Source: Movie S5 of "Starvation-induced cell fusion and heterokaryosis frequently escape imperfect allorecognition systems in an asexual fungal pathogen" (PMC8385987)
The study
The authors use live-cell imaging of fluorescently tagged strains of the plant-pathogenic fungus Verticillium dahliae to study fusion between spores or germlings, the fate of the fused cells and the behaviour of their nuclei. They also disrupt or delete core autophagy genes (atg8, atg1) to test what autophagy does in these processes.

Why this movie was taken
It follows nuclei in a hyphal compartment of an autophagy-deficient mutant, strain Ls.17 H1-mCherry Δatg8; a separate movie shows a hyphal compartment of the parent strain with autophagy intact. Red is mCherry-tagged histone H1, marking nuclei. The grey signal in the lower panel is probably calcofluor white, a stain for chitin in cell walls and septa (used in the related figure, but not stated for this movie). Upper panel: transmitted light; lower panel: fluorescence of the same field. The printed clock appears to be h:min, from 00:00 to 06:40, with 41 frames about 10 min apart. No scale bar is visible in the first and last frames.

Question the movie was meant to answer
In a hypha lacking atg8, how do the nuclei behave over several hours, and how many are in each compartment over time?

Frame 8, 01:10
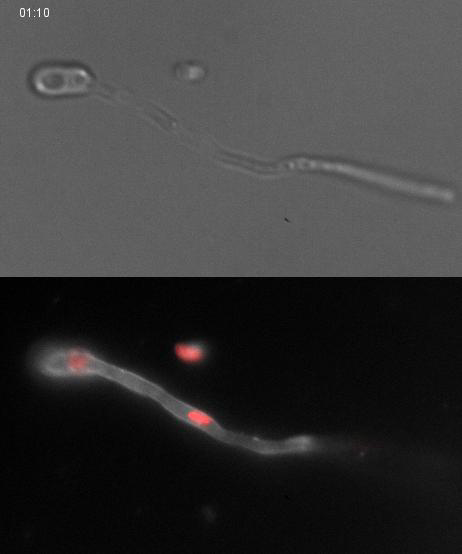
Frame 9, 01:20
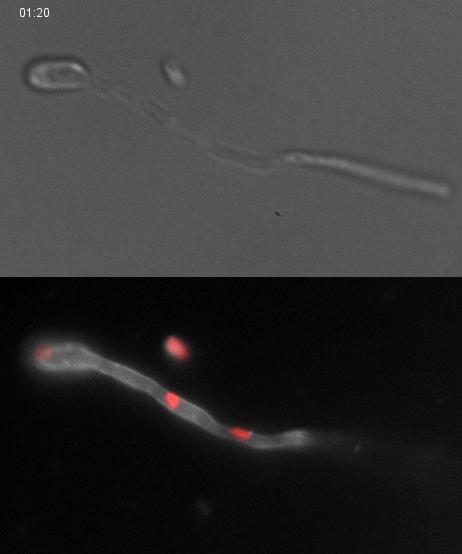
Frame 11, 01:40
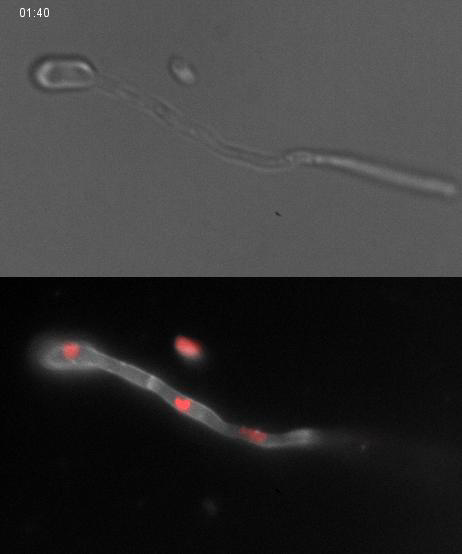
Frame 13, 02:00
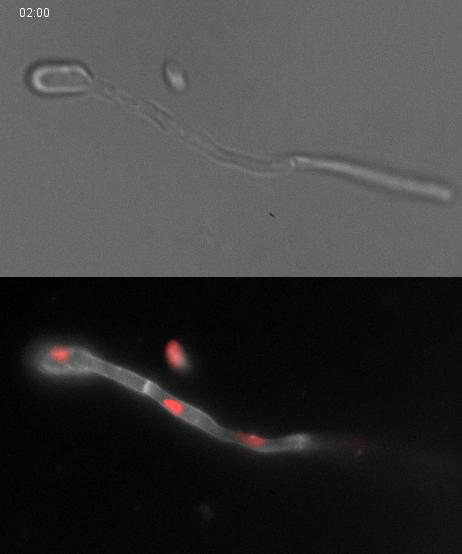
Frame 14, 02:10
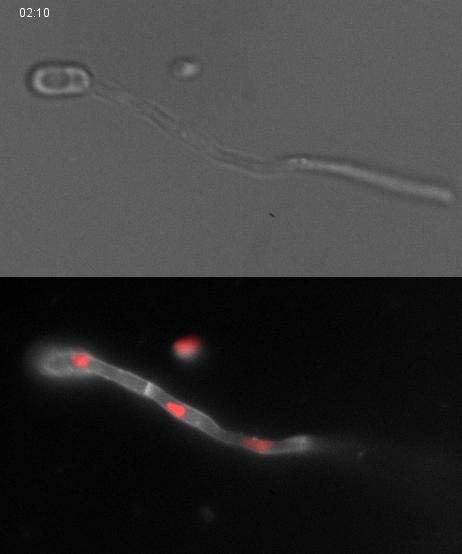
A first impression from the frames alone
The spore nucleus leaves its long-held position in the same interval in which the tube nucleus apparently divides. Seen: the spore nucleus stays at the neck from 00:00 to 01:10. By 01:20, when the tube pair appears, it is at the spore's far end. It is at mid-spore by 01:30 and back at the neck by 02:10. It is never displaced so far again. Established: cytoplasmic microtubules are often remodelled during fungal mitosis. Inference: a mitotic signal or microtubule collapse may spread through shared cytoplasm and release the non-dividing nucleus, or anaphase pushing may displace it. That would reveal cytoplasmic connection before septation, with the neighbour responding in position but not dividing. The vacuole also rearranges, so it could be the direct mover. One event cannot exclude coincidence.

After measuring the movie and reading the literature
Spore nucleus jumps as a neighbouring nucleus divides
In one germinated fungal spore, the nucleus at the spore's neck jumped to the far end in the same ten minutes in which a second nucleus, further along the same cell, seems to divide, and was back about 50 minutes later; this was seen once, and not in two comparable divisions in other movies, so the cause is open.

What could not be tested comes first. The idea that one nucleus's division moves its neighbour needs tubulin imaging, a test of cytoplasmic continuity and many germlings; none is possible here. The one available test went against it: in 0 of 2 comparable divisions, in Movies S3 and S4, did the partner nucleus move. These controls are imperfect, since the nuclei are separated by a fusion bridge and autophagy is intact in S3.

What is seen, in 1 of 1 germling, is a real jump. After drift correction the spore nucleus sits at 78.0 ± 1.9 px for 70 minutes, is 32 px away at the far end at 01:20, lingers in mid-spore until 02:00 and is back at the neck at 02:10. This is the largest of 40 steps; the median is 2 px.

In the same 10 minutes the tube nucleus, which had compacted at 01:10, is replaced by two bodies roughly symmetrical about its old position. Their H1 signal is about 1.2 times that of the old nucleus, while the spore nucleus keeps about 0.8 of its own. So the tube nucleus is the likelier parent, though the values are display-scaled, partly clipped and focus-dependent. No septum is visible between spore and tube before the jump.

Several measurements go against an undivided spore nucleus. Its area drops by about a quarter in that interval. Its signal later rises, as the tube products' does. The septum, clear from 01:40, forms between it and the proximal tube body, with none between the supposed sisters; in Magnaporthe, the nearest case I opened, the first septum forms between sister nuclei. In S4 a dividing spore nucleus leaves the base and a daughter appears at the far end within one frame, much like this jump. Against that rival, total H1 signal did not fall, as it should if a fourth nucleus were hidden, and none is visible in focus.

The vacuole loses its rounded outline as the nucleus leaves and is round when it returns; it may be mover or moved. In S3 a nucleus shifted about 13 px half an hour before a division, so unrelated movement occurs.

The source paper uses this movie to show a binucleate compartment; the passages, Fig. 6 and supplementary legends I read do not mention the excursion.

My judgement: observation confirmed, cause undecided. Displacement linked to the neighbour's mitosis leads at about 35%, barely ahead of the spore nucleus's own mitosis at about 30%. What is new is one timed coincidence.

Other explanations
Rival A (about 30%): the spore nucleus was itself in mitosis, alone or with the tube nucleus. For: its area fell by about 25% in that interval and its signal then rose like the tube products'; the septum formed between it and the proximal tube body, as between sisters in Magnaporthe (PMC5270211); in Movie S4 a dividing spore nucleus leaves the base and one daughter appears at the opposite end of the spore in one 10-min step (1 of 1 division there), much like this jump. Against: if only the spore nucleus divided, its products would carry about 1.85 times its earlier signal and the tube nucleus would have lost about half; its area fell less than in known divisions (S4: about 270 to 136-160, S3: 235 to 88-107); if both divided, a fourth nucleus is needed and total signal should fall to about three quarters, but it did not (about 680 before, 668-764 in frames 10-14), and no fourth nucleus is seen in the spore or in-focus tube. The distal tube is out of focus, with a faint red signal near x = 360 already present before the division.
Rival B (about 20%): vacuole remodelling moved the nucleus. For: timing. Against: it may be a result; later vacuole shape changes come without comparable nuclear travel.
Rival C (about 15%): coincidence. For: 0 of 2 elsewhere; in S3 an upper spore nucleus moved about 13 px 30 min before the partner's division, though it was later degraded. Against: the only large excursion in 6 h 40 min here.
Artefact (<3%): rejected by two registrations and five consecutive displaced frames.

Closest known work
Nearest opened: PMC5270211 (Magnaporthe; by passages). After mitosis in the appressorium one daughter migrates along the hypha, the other stays, and the first septum forms between them near mid-hypha. Same: division, long-range separation, then septum. Different: one parent nucleus, no undivided neighbour. It supports Rival A.
PMC8385987 (source; by passages): same movie; reports the division and binucleate outcome, not the excursion.
PMC6115875 (review; by passages): long mitotic migration in M. oryzae; the travelling nucleus is the dividing one.
PMC7814194 (fission yeast; by passages): nuclei in mitotically arrested cells are displaced to a cell end by actin. Same: displacement to a cell end. Different: it is the mitotic nucleus, in arrested mutants.
PMC4918325 (title and abstract opening only): cytoplasmic microtubule nucleation stops in fission-yeast mitosis, a possible mechanism.
PMC5937734, PMC3271119 (search results only): germling fusion.
What is left as new: one timed coincidence between a neighbour's apparent division and the excursion of a nucleus presumed undivided, in one germling. The eight searches returned no report of this; they cover titles and abstracts only.

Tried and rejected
Drift or a displaced frame: rejected by bright-field and grey registration. An early phase-correlation registration gave unstable shifts and was not used. Only the spore nucleus dividing: disfavoured by H1 signal, not excluded. A second red body in the spore after 01:20: none seen. Automatic search for a nucleus in the out-of-focus distal tube: too weak to decide. Shrinkage of the spore nucleus as pure focus change: area at similar peak brightness is lower afterwards, but equal peak does not prove equal focus. Nuclear positions in S6 were not obtained as numbers, because the printout was cut off; S6 rests on viewing.

